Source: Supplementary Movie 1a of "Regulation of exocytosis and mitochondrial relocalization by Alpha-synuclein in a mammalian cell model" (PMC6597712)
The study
The authors express human alpha-synuclein, or mutants of it, in RBL-2H3 mast cells (a rat line) and test what it does to stimulated exocytosis of recycling endosomes, which they use as a stand-in for synaptic vesicles.

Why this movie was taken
It is the control without alpha-synuclein. Live cells were co-transfected with VAMP8-pHluorin and empty plasmid (pcDNA). VAMP8 is a vesicle SNARE protein found on recycling endosomes; pHluorin (green) is quenched in the mildly acidic endosome interior and fluoresces at neutral pH. Imaging is by TIRF, which shows mainly the part of the cell close to the coverslip. During the movie thapsigargin (250 nM) is added to raise cytosolic calcium; later 50 mM NH4Cl is added to neutralise all compartments, as a reference for total reporter. NH4Cl is stated to follow 300-400 s after stimulation; the exact time of thapsigargin addition is not stated for this movie. Single panel; printed clock runs from 0 to 534 s. Scale bar 10 µm.

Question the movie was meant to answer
In control cells, how does the VAMP8-pHluorin signal near the coverslip behave over time before and after each addition, and where in the cell?

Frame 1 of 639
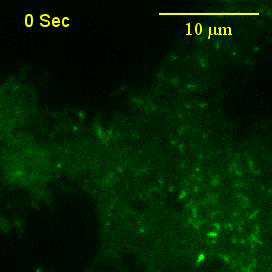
These RBL-2H3 mast cells carry VAMP8, a vesicle SNARE, on recycling endosomes that shuttle membrane between the interior and the surface. When such an endosome fuses, VAMP8 pairs with SNAREs on the plasma membrane, the lumen opens to the neutral medium, and the pHluorin in the lumen loses its protons and brightens. Thapsigargin will block the SERCA pump, so calcium leaking from the ER is not recovered and store-operated entry follows; cytosolic calcium should then rise over tens of seconds and promote fusion. NH4Cl will later neutralise the remaining acidic compartments without needing fusion, revealing the hidden reporter. With empty plasmid in place of alpha-synuclein, this cell sets the normal response.

At the clock's zero the cell is presumably unstimulated, and most of its reporter is probably quenched. A faint haze fills the adherent footprint, consistent with some VAMP8 already resident in the plasma membrane. Scattered puncta and short, elongated bodies, densest and brightest in one region of the footprint, are probably recycling endosomes whose mildly acidic lumen quenches pHluorin only partly; surface clusters or recent spontaneous fusions could look the same in a single frame. The unlit gaps are areas with no cell, or membrane too far from the coverslip for TIRF.

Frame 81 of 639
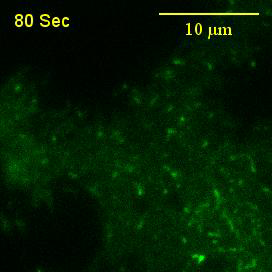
The endosomes keep trafficking, but the cell shows no sign of a wave of fusion. A surge of exocytosis would deliver unquenched VAMP8-pHluorin to the plasma membrane and raise the diffuse signal across the footprint. Instead, that haze stays about level through 80 s, or dims slightly, so either thapsigargin has not been added or its effect has not reached this step.

Most puncta are in new places or replaced within about ten seconds. This favours mobile endosomes entering and leaving the TIRF layer over static surface clusters, although single spontaneous fusions could be mixed in. Two bright bodies in the endosome-rich region stay almost in place, perhaps tethered or docked, and one slowly dims. Nearby, longer, thin profiles are visible by 80 s. They are probably tubular recycling endosomes, which in other cells extend along microtubules, though a row of separate vesicles could look similar. Their visible signal suggests a lumen only mildly acidic, not necessarily an open fusion pore.

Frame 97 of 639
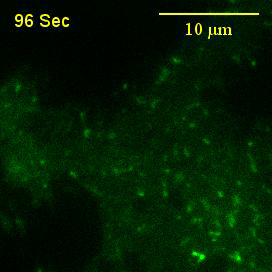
The endosomes keep reshaping and moving, still without a wave of exocytosis: the plasma-membrane haze does not rise through 96 s, so this still looks like resting-type trafficking, whether or not thapsigargin is already present. In the endosome-rich region, the long thin profile seen at 80 s gives way within about four seconds to two compact bodies near where it lay. A recycling tubule probably retracted or split, although separate vesicles shifting, or the tubule tilting out of the TIRF layer, would look much the same. The lower body then stays nearly in place.

Not every carrier is mobile. A short bar, the bright paired body, a curved profile and several puncta along the cell margins hold position, which suggests docking, tethering or stable surface clusters and qualifies the earlier emphasis on turnover. Another body near the bright pair becomes compact and brighter by 92 s and persists to 96 s. With no visible spreading halo, endosome arrival or condensation is at least as likely as fusion.

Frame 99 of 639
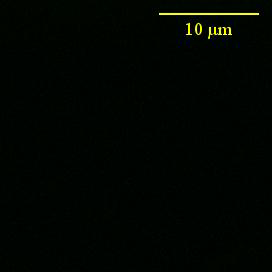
The cell's behaviour cannot be read at this moment, because the whole reporter signal is missing rather than altered. The plasma-membrane haze, the mobile puncta and the bright, stationary bodies all vanish together within two frames of the 96 s view, and the printed clock goes with them, so this is a blank or interrupted frame.

Cell physiology would not do this. Endocytosis and reacidification take seconds to minutes in other cells and would leave surface VAMP8-pHluorin glowing. A loss of adhesion would take the cell out of the TIRF layer unevenly, and neither would erase the clock. The gap should therefore not be counted as quenching or retrieval.

The break may mark the pause for adding thapsigargin, but nothing here confirms it. If so, the steady haze up to 96 s would be the unstimulated baseline, and the test is whether it climbs once the signal returns.

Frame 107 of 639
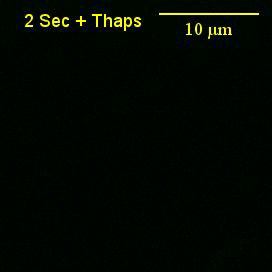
Thapsigargin has now been added: the printed clock restarts at "0 Sec + Thaps" and reads 2 s here. This settles the earlier uncertainty. The mobile endosomes and level plasma-membrane haze seen up to 96 s were the cell's unstimulated behaviour, and the interruption brackets the drug addition.

The cell's response still cannot be read, because neither the VAMP8-pHluorin haze nor the brighter endosomes have returned with the clock; the slight patchiness is too weak and blocky to count as fusion. The signal disappeared before this clock began, so its absence is not an effect of thapsigargin and most likely reflects interrupted imaging.

In the cell, the drug has probably only begun to reach SERCA. ER calcium leak and store-operated entry typically build over tens of seconds in other cells, so even a clear view at 2 s would probably show little extra exocytosis.

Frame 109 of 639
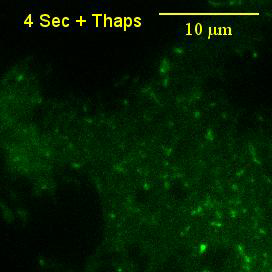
The cell is visible again 4 s into the thapsigargin clock and shows no obvious burst of exocytosis. The plasma-membrane haze, puncta and short tubular profiles all reappear together, which fits restored imaging; fusion would not switch on the whole footprint at once. The haze is as faint as before the break, and the partly quenched endosomes are still concentrated in the endosome-rich region, with separate puncta and bars and no spreading halos.

The whole cell image has moved by about 0.8 µm during the break, probably a disturbance from adding the drug. Allowing for that shift, the one very bright compact body is the longer-lived half of the bright pair seen before the drug, so it is a persistent endosome or cluster and not a new fusion; its partner is no longer visible. The short bar nearby also survives, which suggests that some carriers stay docked or tethered through the addition. The adherent lobe on the opposite side keeps its stronger diffuse glow, probably from closer contact with the coverslip or more surface VAMP8.

SERCA block has probably only just begun to let ER calcium leak outward, so this serves as a near-baseline for judging later fusion.

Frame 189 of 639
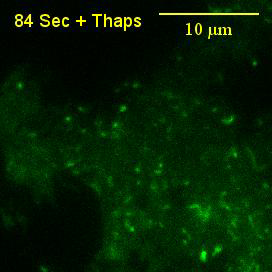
Eighty seconds after SERCA block began, the cell shows its first likely fusions but no sustained wave of exocytosis. ER calcium has probably been leaking out and store-operated entry starting, but calcium is not measured here. The plasma-membrane haze stays flat until about 75 s; then it begins to edge up, by roughly a tenth over the main footprint and more beside the concave margin. Over the opposite lobe it has dimmed instead, perhaps through bleaching or looser contact with the coverslip.

Trafficking continues: many puncta turn over, while the brightest compact body persists throughout, as does a curved profile near the cell margin. Their small shared shift matches the rest of the cell, so they are probably tethered or docked. A second body seen beside the brightest one from about 20 s also stays.

The best candidate for fusion is in the endosome-rich region, where a compact spot at 72 s flares into a broad, haloed patch at 76 s, is narrower at 78-82 s and flares again, irregularly, at 84 s. VAMP8 spreading from successive openings at one site could produce this, but so could clustered endosomes or tubules; a similar patch nearby at 44 s did not last.

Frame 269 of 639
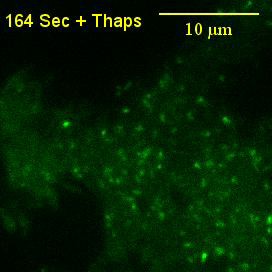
The cell now releases VAMP8 in small local pulses, and more endosomes become visible at its adherent membrane. In the endosome-rich region the broad patch of 84 s disperses into the surrounding haze within about two seconds, which favours an endosome opening over one moving away. The opposite lobe then gives a clearer pulse: several bodies in it flare at about 106 s, its haze is about half as bright again by 108 s, and the extra signal spreads and decays to near its starting level by 164 s. Fusion of a few endosomes, followed by diffusion and perhaps endocytosis, fits this; a passing change in contact with the coverslip could add to it. Across the main footprint the haze rises only by about a sixth, mostly before 100 s, and then holds.

From about 112 s compact puncta become more numerous in the central footprint and toward its upper margin. Rising calcium could be promoting endosome delivery or docking, or partial neutralisation could be making more of them visible; calcium and pH are not measured.

One punctum near the neck joining the opposite lobe brightens over roughly 96-124 s and then persists almost in place. This slow rise fits cargo accumulation, loss of acidity or closer docking better than abrupt full fusion. The original brightest body also stays, whereas an elongated cluster bright at 152 s has faded by 164 s.

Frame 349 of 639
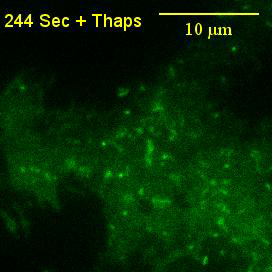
The cell now makes a larger, lasting net addition of VAMP8 to its surface. Between about 216 and 240 s the plasma-membrane haze rises by roughly 40% across the central and lower endosome-rich footprint and stays up at 244 s. Endosomes emptying unquenched VAMP8 into the surface faster than endocytosis retrieves it would do this, probably driven by calcium entry. Two flares in the lower footprint support it. A broad patch appears at 220 s where no bright body sat before and disperses within a few seconds, and a bright body with a halo flares at 230 s and spreads into the haze by about 234 s. The opposite lobe gains less, so release is uneven, and closer local contact with the coverslip could contribute.

The punctum near the neck is a weaker candidate: it stays compact through about 212 s, is a dimmer, broader patch at the same site at 216 s and is then gone. VAMP8 spreading after a long docked phase fits, though departure from the TIRF layer could look similar.

Larger carriers also form. A rounded patch at 192-204 s is followed at nearly the same place by an elongated body that persists to 244 s, probably tubulating or clustered endosomes. The original brightest body has dimmed, mostly by about 212 s.

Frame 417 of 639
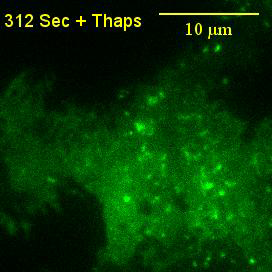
The cell now makes its clearest exocytic step so far: a sudden addition of unquenched VAMP8 to the plasma membrane. Single local releases lead up to it. At 248 s a broad, irregular patch flares at the neck for a frame or two, and the haze over the neck and adjoining opposite lobe is higher afterwards. At 296 s a bright body with a wide halo flares beside the concave margin where nothing comparable sat at 294 s; the halo fades within a few seconds, and the haze there stays raised. Over the main footprint the haze meanwhile creeps up only slightly.

From about 304 s it turns upward, and it climbs steeply after 308 s. Several bodies flare beside the concave margin and farther up the footprint at 306-312 s, and by 312 s the haze is nearly half as bright again, strongest beside that margin and fading toward the opposite lobe.

Fusion of several endosomes followed by lateral diffusion of VAMP8 fits this gradient, probably driven by calcium. The near-simultaneous start at separate sites suggests a shared trigger, perhaps a late calcium rise, but closer coverslip contact may contribute. NH4Cl is not labelled yet, and neutralisation should light endosomes throughout the footprint.

Meanwhile, the elongated carrier breaks up by 268 s, and other endosomes keep forming and dispersing, so trafficking continues alongside release.

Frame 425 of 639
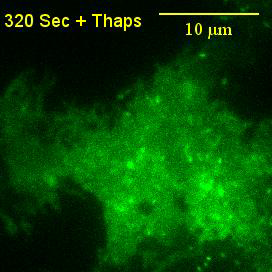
The cell has moved from a local addition of VAMP8 to fusion at several sites within about eight seconds. At the neck, a patch with a soft halo appears by 316 s where no comparable body sat at 312 s, and by 320 s it has dispersed while the surrounding haze has risen. Near the upper margin, a bright compact body gives way to a dim patch and then to haze, and another broad patch beside that margin spreads likewise. Endosomes probably open there, neutralise their lumen and let VAMP8 diffuse into the plasma membrane, faster than endocytosis can retrieve it.

Surface haze now fills the central and upper footprint, about a third brighter than at 312 s, and fewer discrete puncta stand out. The opposite lobe gains much less, and puncta beyond the lower margin do not brighten, which argues against global neutralisation. Calcium probably drives this. Single releases came earlier, so some endosomes could already fuse; a late calcium rise, or slow docking and priming, could each explain why so many open together only now, about five minutes after the drug. Some compact bodies remain in the endosome-rich region, so the pool is not exhausted.

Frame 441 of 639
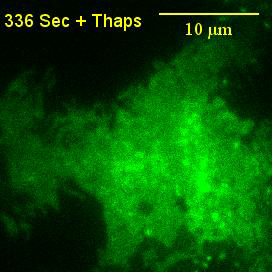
The cell keeps adding VAMP8 to its plasma membrane, and the fusion sites shift from place to place. A compact body appears at 332 s in the upper central footprint, and by 336 s it has been replaced by a broad, bright patch. That is the sequence expected when an endosome opens and its VAMP8 spreads. This patch merges into a diffuse band reaching down to the persistent bright body, which is now elongated; several endosomes fusing close together, or a tubulating one, could form it.

Near the neck, a spot at 328 s is gone by 332 s, and a haloed patch in the opposite lobe appears at 332 s and vanishes by 336 s. That lobe therefore probably also releases, although its haze barely accumulates.

Surface signal now reaches the scalloped upper margin, where several puncta have disappeared. VAMP8 diffusing outward fits, but membrane spreading or closer contact could contribute. Puncta beyond the lower margin remain largely unchanged, so global neutralisation is still unlikely.

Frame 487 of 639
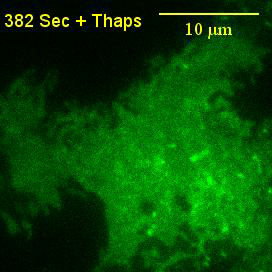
The cell passes from a phase dominated by fusion to one dominated by spreading and sorting of the VAMP8 already delivered. The plasma-membrane haze peaks at about 340 s. One more release candidate appears in the central footprint, where a broad patch flares at 344 s and is largely dispersed by 352 s. The diffuse band from 336 s also fades, leaving a short row of puncta that thins by 360 s.

After the peak the central haze falls by about a fifth, while the far arm beyond the upper margin keeps brightening, by about half again between 336 and 360 s, before levelling off; the opposite lobe changes little. VAMP8 diffusing outward from the fusion sites would even the signal out this way, and the arm spreading or settling closer to the coverslip could add to it. Some endocytosis or bleaching may add to the central decline.

The persistent bright body shrinks and fragments from about 352 s, through partial release, splitting or departure from the TIRF layer. Above it, two neighbouring puncta draw together from 360 s, and a sharp bar occupies their place at 382 s. This is probably endosomes joining or tubulating, so carriers remain active. NH4Cl is still not labelled.

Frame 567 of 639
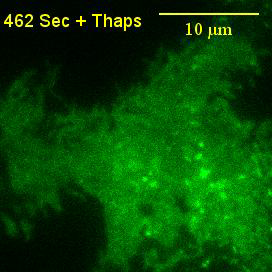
The cell first loses surface VAMP8 slowly, then delivers a second, smaller pulse. From 382 s the plasma-membrane haze over the central and upper footprint drifts down until about 434 s; endocytosis followed by reacidification could lower it gradually, as could bleaching or further spreading. Between about 444 and 454 s it rises again by roughly a tenth and holds to 462 s, recovering about a quarter of what had been lost since the 340 s peak.

Local flares accompany this rise. A patch brightens at the neck at 446 s, the endosome-rich region brightens broadly at 446-450 s, a haloed patch spreads where the neck meets the central footprint at 452 s, and another flares low in the footprint at 456 s; most disperse within a few seconds. Renewed fusion fits, probably still under raised calcium, so the releasable pool was not exhausted by the first wave. The opposite lobe changes little, and the selective brightening gives no sign of NH4Cl neutralisation.

In the endosome-rich region the sharp bar has broken into smaller bodies by 396 s, so the joining or tubulation was transient. A compact body just below it is bright from 396 s and remains to 462 s, while puncta gather around it into a loose, changing column. These are probably arriving or newly loaded recycling endosomes that are only partly acidic, possibly carrying retrieved VAMP8.

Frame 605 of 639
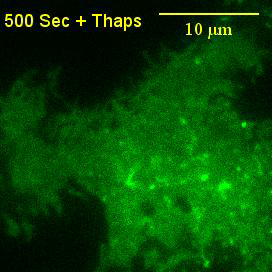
The cell keeps sorting endosomes beneath a plasma membrane still rich in VAMP8, with no new wave of release. The surface haze stays level or declines slightly, so delivery no longer clearly outpaces endocytosis, bleaching and spreading.

The column of puncta in the endosome-rich region loosens after about 468 s and has largely dispersed by 500 s. The compact body at its base stays, so it is probably tethered, while a broad patch beside it condenses by 480 s into a bright cluster that persists. Toward the neck, a faint arc at 494 s becomes a sharp, curved profile about 2 µm long at 500 s, probably a recycling tubule forming or entering the TIRF layer.

One fusion candidate lies lower in the footprint: a punctum stable through 480 s becomes a broader, curved patch at 488 s and fades by 494 s, although tubulation or departure would also fit. A punctum at the margin opposite the neck appears by 480 s and remains. These selective changes argue against NH4Cl having neutralised the endosomes yet.

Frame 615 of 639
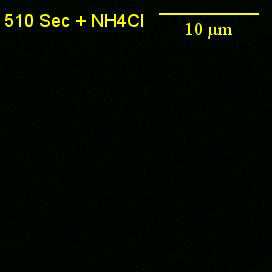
The cell has now been given NH4Cl, but its response cannot be read yet. The label changes to NH4Cl at 502 s and the view stays blank to 510 s: the plasma-membrane haze, the tethered compact body, the bright cluster and the curved tubule are all missing at once. Neutralisation can only unquench VAMP8-pHluorin, and surface VAMP8 already sits at neutral pH, so a loss of signal is the opposite of what the drug does. As at the thapsigargin addition, this is almost certainly interrupted imaging, not retrieval or quenching.

In the cell, ammonia is probably already crossing endosomal membranes and binding lumenal protons, which in other cells raises pH within seconds and needs no fusion.

The label also supports the earlier reading: the haze gains at 216-240 s, 308-340 s and 444-454 s all came well before NH4Cl, so the added base did not cause them. The 500 s view is the last reference before neutralisation. NH4Cl comes later here than the stated 300-400 s.

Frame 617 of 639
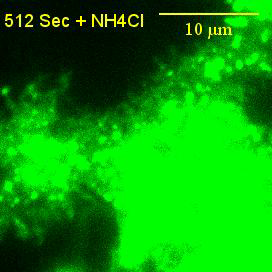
NH4Cl has neutralised the cell's acidic compartments, exposing a large VAMP8 pool that thapsigargin never brought to the surface. Ammonia crosses membranes and takes up lumenal protons, so pHluorin brightens without fusion. The rise is nearly complete when the view returns by 512 s, so its onset within the 12 s since 500 s is hidden.

The main footprint becomes almost uniformly saturated, the opposite lobe saturates at its centre, and puncta light up along the neck and thin margins. Such widespread brightening fits neutralisation, unlike the local, haloed patches seen after thapsigargin. The thin tip of the opposite lobe, which holds few endosomes, gains only about a fifth while the endosome-filled body saturates, so increased detector gain is an unlikely explanation. Cell-free areas stay much dimmer but glow more than before, probably scattered light from deep in the cell.

This supports the initial view that most reporter was quenched, and suggests that stimulated fusion exposed only a minority. Saturation prevents an exact fraction, and light from deeper compartments may contribute. The revealed pool may also include late endosomes or secretory granules, where VAMP8 occurs in other mast-cell work (PMC4575180).

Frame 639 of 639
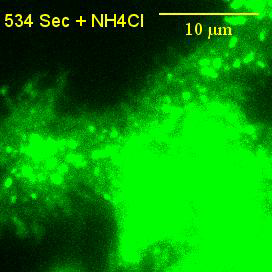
The cell's endosomes stay largely neutralised, but the revealed VAMP8 signal is past its peak and slowly falling. In the opposite lobe the saturated patch is broadest at about 512-516 s, then shrinks and separates by 534 s into compact bodies, probably individual endosomes or clusters. The cluster near the upper margin also resolves into several bodies. Photobleaching of newly unquenched pHluorin is a likely cause; partial reacidification by the proton pump, or endosomes leaving the TIRF layer, could add to it. Fusion would instead spread VAMP8 into the surface haze, and no haloed patches are visible outside saturation.

Many bodies keep their places, while puncta near the neck shift, so some movement continues. The main footprint remains mostly saturated, hiding changes there.

Overall, this control cell shows steady resting traffic, delayed and local VAMP8 delivery after thapsigargin, then a much larger reserve under NH4Cl. With one cell and no calcium measurement, the link from calcium to fusion remains inferred.

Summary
VAMP8 sits on recycling endosomes whose acidic lumen quenches pHluorin. Fusion exposes the lumen to neutral medium, and VAMP8 then spreads into the plasma membrane. Before drug (0-96 s on the first clock), the cell kept endosomes moving beneath a faint, level surface haze. Thapsigargin restarted the clock; calcium probably rose afterwards but was not measured.

For about 75 s the cell changed little. Small local releases followed: in the endosome-rich region at 76-86 s and in the opposite lobe at about 106 s, where the gain faded by 164 s. More endosomes also became visible near the adherent membrane from about 112 s. A lasting haze gain of about 40% came at 216-240 s, then single flares at the neck (248 s) and concave margin (296 s). The main wave ran from about 308 to 340 s, with haloed, dispersing patches at several sites. VAMP8 then evened out and its central signal fell until about 434 s, when a second, smaller pulse at 444-456 s partly rebuilt it; it then stayed nearly level to 500 s. NH4Cl, labelled from 502 s, neutralised the remaining compartments; by 512 s the main footprint was nearly saturated, and the signal fell slightly by 534 s.

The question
The movie answers this partly. Resting signal is low and steady (frames 1-97). After thapsigargin it rises late, unevenly and in steps: slightly at frames 181-213, with a passing pulse in the opposite lobe; clearly at frames 321-345; then strongly at frames 413-445, first beside the concave margin, then at the neck and in the central and upper footprint. The far upper arm keeps brightening to frame 465. A decline (frames 445-539), a partial rebound (frames 549-559) and a near-level plateau (to frame 605) follow. The opposite lobe gains less overall. NH4Cl produces a far larger increase across the footprint, including margins with little earlier signal (frames 617-639).

Timing and location are clear. Individual fusions are inferred from two-second frames, both additions hide gaps, saturation prevents a released fraction, and this is one cell without a vehicle control. Averaged over the field, the signal roughly tripled at its peak; in the companion movie with low alpha-synuclein it rose by only about a tenth, but that too is a single example.

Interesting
First, the main release lagged thapsigargin by about five minutes and started at several sites within seconds, although single releases came from about 76-106 s. Some endosomes were therefore ready early, so a late or stepwise calcium rise could set the timing, as could slow docking or priming. The timing is certain, the cause is not. Simultaneous calcium imaging, with store-operated entry blocked, would test this.

Second, the upper margin, marked mainly by puncta until about 304 s, became a continuous, ragged sheet by 360 s, and its far arm went on brightening for about 20 s after the centre had peaked. Outward diffusion of VAMP8 through membrane already there fits this order, but the cell may also have spread or ruffled as endosomes added membrane. I am confident of the change but unsure which applies. A constitutive membrane marker, with interference reflection imaging, would separate them.

Third, roughly micrometre-sized dark spots in the central footprint persist from the first minute to 500 s, moving with the cell when it shifted at drug addition, and stand out more as the haze brightens. Membrane lifted from the coverslip is likely; zones excluding VAMP8 are possible. Confidence is high for persistence, low for cause. Membrane dye with variable-angle TIRF would distinguish these.

